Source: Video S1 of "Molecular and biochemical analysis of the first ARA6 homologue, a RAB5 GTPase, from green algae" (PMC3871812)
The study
The authors cloned CaARA6, a small GTPase of the membrane-trafficking RAB5 family, from the characean alga Chara australis. Because these algae could not be transfected, they expressed the tagged protein transiently in leaf epidermal cells of Nicotiana benthamiana, by Agrobacterium infiltration, and examined where it goes.

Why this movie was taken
It belongs to the description of the behaviour of CaARA6–GFP-labelled organelles in living cells, without (probably this movie) or with the inhibitor. Green is CaARA6 with GFP at its C terminus, driven by the Arabidopsis ubiquitin-10 promoter. Single panel, confocal laser-scanning microscopy, 37 frames. Printed scale bar 10 µm. No clock is printed; the paper's velocity series used 1.3 s intervals, but the interval of this file is not stated.

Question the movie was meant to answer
What, if any, movement do the CaARA6–GFP-labelled organelles show over time?

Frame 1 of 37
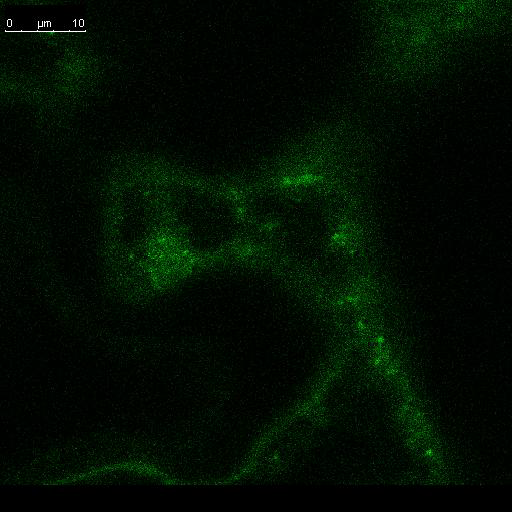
This is a leaf epidermal cell of *N. benthamiana*, where a large vacuole confines the cytoplasm to a thin peripheral layer and strands. CaARA6–GFP sits in that cytoplasm both as small bright bodies and as a diffuse haze, while the dark, unlabelled spaces are probably mostly vacuole. In Arabidopsis, ARA6 is held on membranes by lipids at its N terminus, so a C-terminal GFP leaves the anchor free. There it marks multivesicular endosomes, which carry cargo toward the vacuole, and also the plasma membrane. The puncta here, roughly 1 µm or less across, fit endosomes. The haze may be unanchored protein or out-of-focus membrane, and the thin curved line at the cell edge could be plasma membrane or cortical cytoplasm.

In plant cells, myosin XI motors pull organelles along actin bundles, and that traffic helps drive streaming. The movie tests whether these endosomes travel that way; cytochalasin D, if this is the treated leaf, should suppress it.

At the start, several puncta line one cytoplasmic strand, and a streak about 5 µm long lies on another. The streak may be clustered endosomes or one moving during the scan. A broader mass about 6 µm wide is probably pooled cytoplasm, possibly around or including the nucleus. One frame cannot show whether anything moves.

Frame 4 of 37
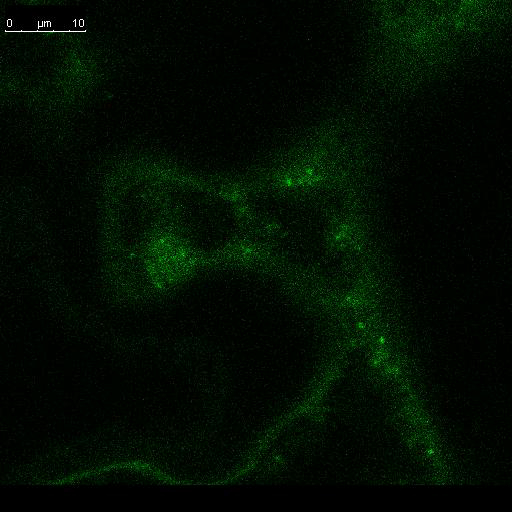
The endosomes are mostly wiggling in place rather than travelling. Along the cytoplasmic strand, the same CaARA6–GFP puncta can be matched across all four frames and end within about 0.5 µm of where they began, while the strands and the broad cytoplasmic mass keep their shape. That is probably thermal jostling or loose tethering, with no sign of sustained myosin-driven runs here.

The 5 µm streak held its place for two frames, then resolved into at least two puncta in the same patch of cytoplasm. This favours a cluster of endosomes over the single moving organelle I had allowed for. Its members probably shifted locally or came into focus; fission cannot be inferred.

In untreated *N. benthamiana* epidermis, organelles often move at micrometres per second, though they also pause. If frames are about 1.3 s apart, such runs would have been obvious. The stillness therefore fits cytochalasin treatment, but a quiet cell or resting phase would look the same.

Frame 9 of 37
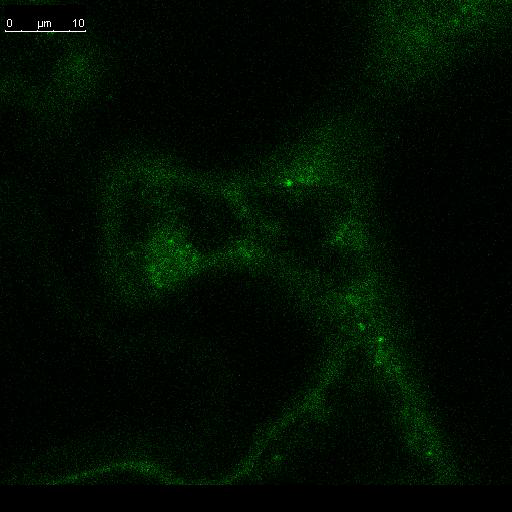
The endosomes still make no long-range runs. Along the strand, three matched CaARA6–GFP puncta end within about 0.3 µm of their earlier positions, while the strands keep their layout. Stillness across all nine frames makes a brief pause of individual organelles less likely and suggests that transport is quiet in this whole region, whether from cytochalasin or from the cell's own state.

Not every endosome is equally fixed. In the former streak, one punctum stays put while its neighbours fade into haze by frames 7–9. Because they part company, these were probably separate endosomes held near one another rather than one rigid aggregate. The neighbours probably left the focal plane; no departure along a strand is visible, and nothing establishes fusion with the remaining punctum. Within the broad cytoplasmic mass, what appears to be a single punctum creeps about 1 µm over five intervals. That could be slow diffusion or local cytoplasmic flow, and is too short to imply a motor.

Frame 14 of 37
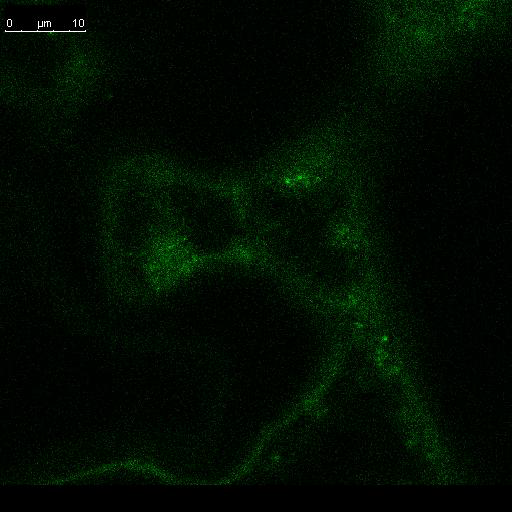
The endosomes remain locally confined, and the cluster that seemed to be dispersing has regained its members. Beside the steady punctum, one or two CaARA6–GFP neighbours reappear at frame 10, about 1–2 µm away, and through frame 14 they keep changing brightness and spacing within the same patch of cytoplasm. Their return supports the earlier reading that they had slipped out of the focal plane, and weakens fusion or departure as explanations, although replacement by other endosomes cannot be excluded. Something probably holds this group loosely together, perhaps a cytoplasmic pocket or a tether.

Along the strand, the two best-matched endosomes finish about 0.3 and 0.6 µm from their frame 9 positions, with no sustained direction. Another, farther along, fades in place after frame 10, and the punctum creeping through the broad mass is no longer distinct, so its motion cannot be followed further. The strands flex slightly but keep their connections. Actin-driven transport therefore still looks quiet here, without revealing whether a drug is the cause.

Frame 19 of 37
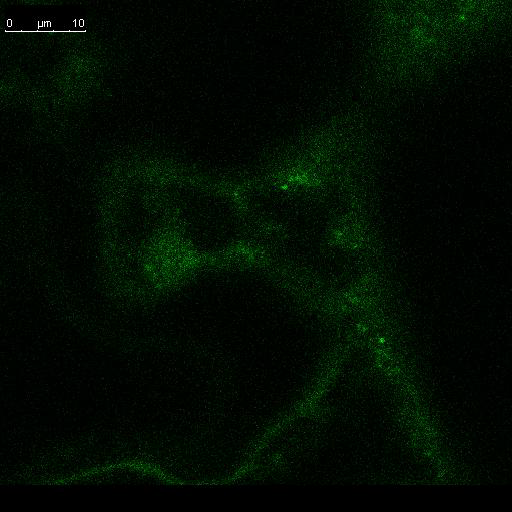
The endosomes still shift only within their own neighbourhoods, though one now shows a hint of direction. The cluster member I had called steady creeps about 0.8 µm toward the vacuole-facing edge of its cytoplasm, while its neighbours, fading and reappearing, stay near their old places. The gap between them widens only slightly, from about 1.6 to 2 µm, so any tether must be loose. At 1.3 s per frame this would average roughly 0.1 µm/s, slow enough for diffusion or local cytoplasmic deformation and well below typical myosin XI-driven runs.

Along the strand, the best-matched endosome shifts about 0.5 µm back toward its frame 9 position. In the place of its nearest companion, two dimmer puncta roughly 1 µm apart can now be told apart from about frames 16–18. A second endosome probably came into focus beside a fading one. One organelle dividing would look similar, but nothing here establishes fission. Two others farther down blur into haze, probably leaving focus. A fine bridge between cytoplasmic strands sharpens around frames 17–18 and then softens, but the network persists. Cytoplasm is therefore locally mobile while long-range transport stays quiet; whether cytochalasin is responsible remains open.

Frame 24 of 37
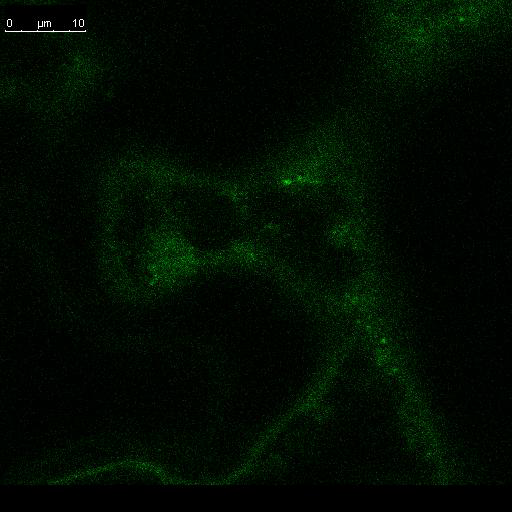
The one hint of directed movement has reversed. The cluster endosome that had crept toward the vacuole-facing edge returns about 0.6 µm toward the interior of its cytoplasmic patch, mostly in small steps, while its nearest visible CaARA6–GFP-labelled neighbour stays nearly fixed. Their gap goes back from about 2 to 1.6 µm. Such back-and-forth fits confined diffusion, a loose tether or flexing cytoplasm better than a motor run along actin.

Along the strand, the best-matched endosome ends only about 0.2–0.3 µm away, and by frame 24 a punctum stands out again farther down, where haze had been. It may be one of the endosomes that blurred earlier, now back in focus, although its identity is uncertain. The bridge between strands becomes patchier, with a small stationary spot along it; it may be thinning or shifting out of focus. Long-range transport remains quiet through frame 24, without showing whether cytochalasin is the cause.

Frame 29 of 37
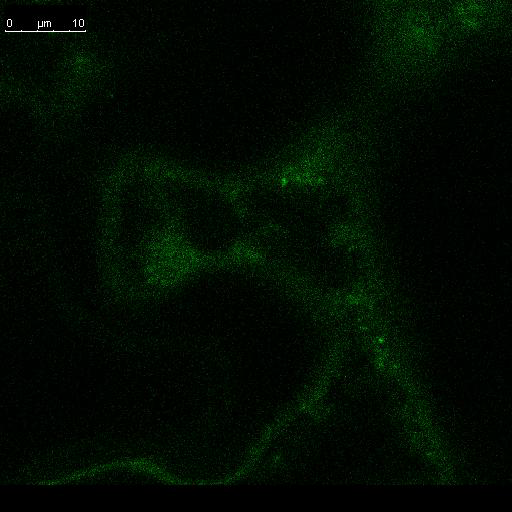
The endosomes remain trapped in their local surroundings, and the cytoplasm holding them flexes a little without streaming. The cluster endosome that had turned back now drifts about 0.4 µm sideways along the vacuole-facing edge, away from its neighbours, rather than out toward the vacuole again. This change of direction, with little net progress, strengthens the case for confined jostling over motor-driven travel. The best-matched strand endosome also ends only about 0.3 µm away.

Its farther neighbour fades nearly in place, and so does the punctum in the cytoplasm beyond the cluster. Because the surrounding haze dims by only a few percent over these frames, these endosomes probably slipped out of focus. Bleaching alone is less likely, although loss of CaARA6–GFP from the membrane cannot be ruled out. Small spots near the strand junction and in the cytoplasm beside the broad mass stand out around frame 27, then soften without visibly travelling.

The lower strands bend slightly but keep their connections. Actin may still help support them, but this persistence cannot tell intact actin from cytochalasin-treated actin.

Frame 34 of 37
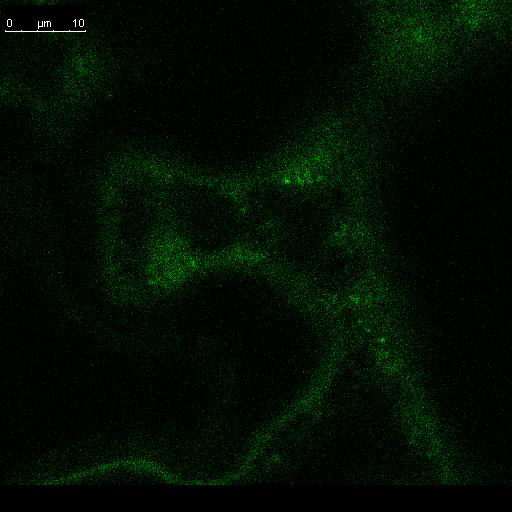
The endosomes keep jostling within the same small pockets, and the group in the cytoplasmic patch proves again to be several separate bodies. From frame 32 its neighbours sharpen out of the haze, and by frame 34 three or four CaARA6–GFP puncta sit in a row along the vacuole-facing edge. The brightest has slid about 0.3 µm back along that edge toward its neighbours, undoing most of its earlier sideways drift. No motor run is needed to explain this.

The best-matched strand endosome dims at frame 31 and returns at frame 32, ending within about 0.2 µm of its frame 29 position. Recovery in place within one interval fits a brief change of focus better than bleaching or lasting loss of CaARA6–GFP from the membrane. From frame 33 the whole field brightens together, with the image noise, which fits a raised detector gain rather than more CaARA6–GFP in the cell. A spot at the end of the lower bridge stands out in frames 32–33 and then softens without visibly travelling. Long-range transport remains quiet, with the drug question still open.

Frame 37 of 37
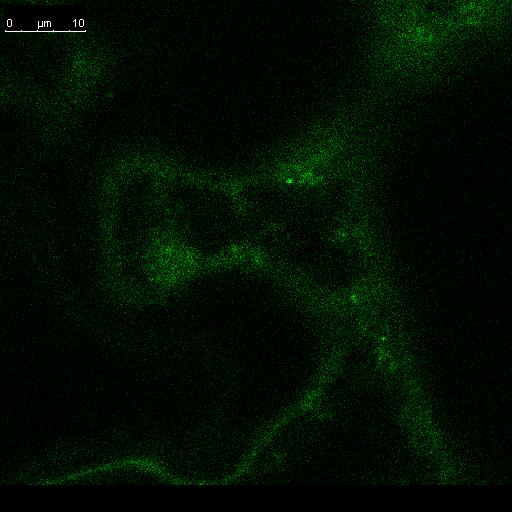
The endosomes end the movie as they began, jostling in place while long-range transport stays quiet. The brightest cluster member shifts only about 0.3–0.4 µm along the vacuole-facing edge, mostly between frames 35 and 36, while its row of CaARA6–GFP neighbours blurs back into haze. The best-matched strand endosome nearly vanishes at frame 36 and returns at frame 37 within about 0.3 µm, again most simply by leaving and re-entering focus. A punctum at the strand junction sharpens almost in place, whereas two small ones beyond it fade without visibly travelling.

Across all 37 frames, no endosome I could follow made a sustained run along a strand. Reversals and persistent neighbourhoods point to confined diffusion or loose tethering within slightly flexing cytoplasm. In the study's companion movie, by contrast, two puncta travel about 10 µm along a strand in five intervals while others stay put. If these are the untreated and cytochalasin-treated leaves, this one is more likely the treated leaf. A quiet untreated cell would look the same, however, and without a stated treatment or interval the movie alone cannot decide.

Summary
In this *N. benthamiana* epidermal cell, CaARA6–GFP labels small bodies, probably multivesicular endosomes, in thin cytoplasm and strands around a large vacuole. In plant cells, myosin XI hauling organelles along actin normally drives fast transport; in this species several organelle types average 0.6–1.5 µm/s, though many are nearly immotile at any time (PMC4591342). Here such transport stayed quiet through all 37 frames (about 47 s if the interval is 1.3 s).

The best-matched strand endosome stayed within about 0.7 µm of its frame 1 position and ended about 0.4 µm from it, despite dimming and returning at frames 31–32 and 36–37. Its wandering does not grow with time, as expected of confined motion. The streak of frame 1 resolved by frame 4 into separate endosomes. Its brightest member crept about 0.8 µm toward the vacuole-facing edge by frame 19 and came back by frame 24. After that it mainly slid 0.3–0.4 µm to and fro along that edge. Neighbours faded and reappeared in the same patch, most simply by changing focus. The strands flexed but kept their layout. Confined diffusion or loose tethering in slightly deforming cytoplasm explains this without motor runs.

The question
The movie answers this partly. The CaARA6–GFP organelles that can be followed jostle over tenths of a micrometre, at most about 1 µm, and often turn back. None makes a sustained run along a strand. Frames 1–37 show this for the strand endosome, and frames 14–24 show the cluster member's excursion and return. Bodies that faded could have moved away unseen.

The movie does not itself show why transport is quiet. In the study's companion movie, two similar puncta travel about 10 µm along a strand in five intervals, while others stay put, so these organelles can move far. If the pair is untreated and cytochalasin D-treated, this quiet movie is more likely the treated one. In pollen tubes, cytochalasin D leaves lipid droplets with only residual wobbling (PMC10346980), which resembles what is seen here. An inactive untreated cell would look the same, and neither the treatment nor the interval is stated for this file, so speeds and the role of actin remain uncertain.

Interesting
1. Several endosomes stay grouped along one vacuole-facing edge (frames 1–37, clearest around 34). They may be tethered near the tonoplast, where such endosomes deliver cargo, or merely caught in a cytoplasmic pocket. The grouping is fairly certain, the tether a guess. Imaging with a tonoplast marker, and in plants lacking tethering factors, would test it.

2. CaARA6–GFP forms a persistent haze as well as puncta. Some of the algal protein may be unanchored, through overexpression or incomplete lipidation in this host, though out-of-focus membrane could contribute. My confidence is low. Cell fractionation, weaker expression and a lipidation-site mutant would help.

3. Strands keep their connections while endosomes barely move, so strand upkeep may need less actin activity than transport does. I am fairly sure the strands persist, but unsure of this meaning, since the movie may be too short for collapse. A live actin marker, with longer imaging before and after cytochalasin D and a solvent control, would test it.

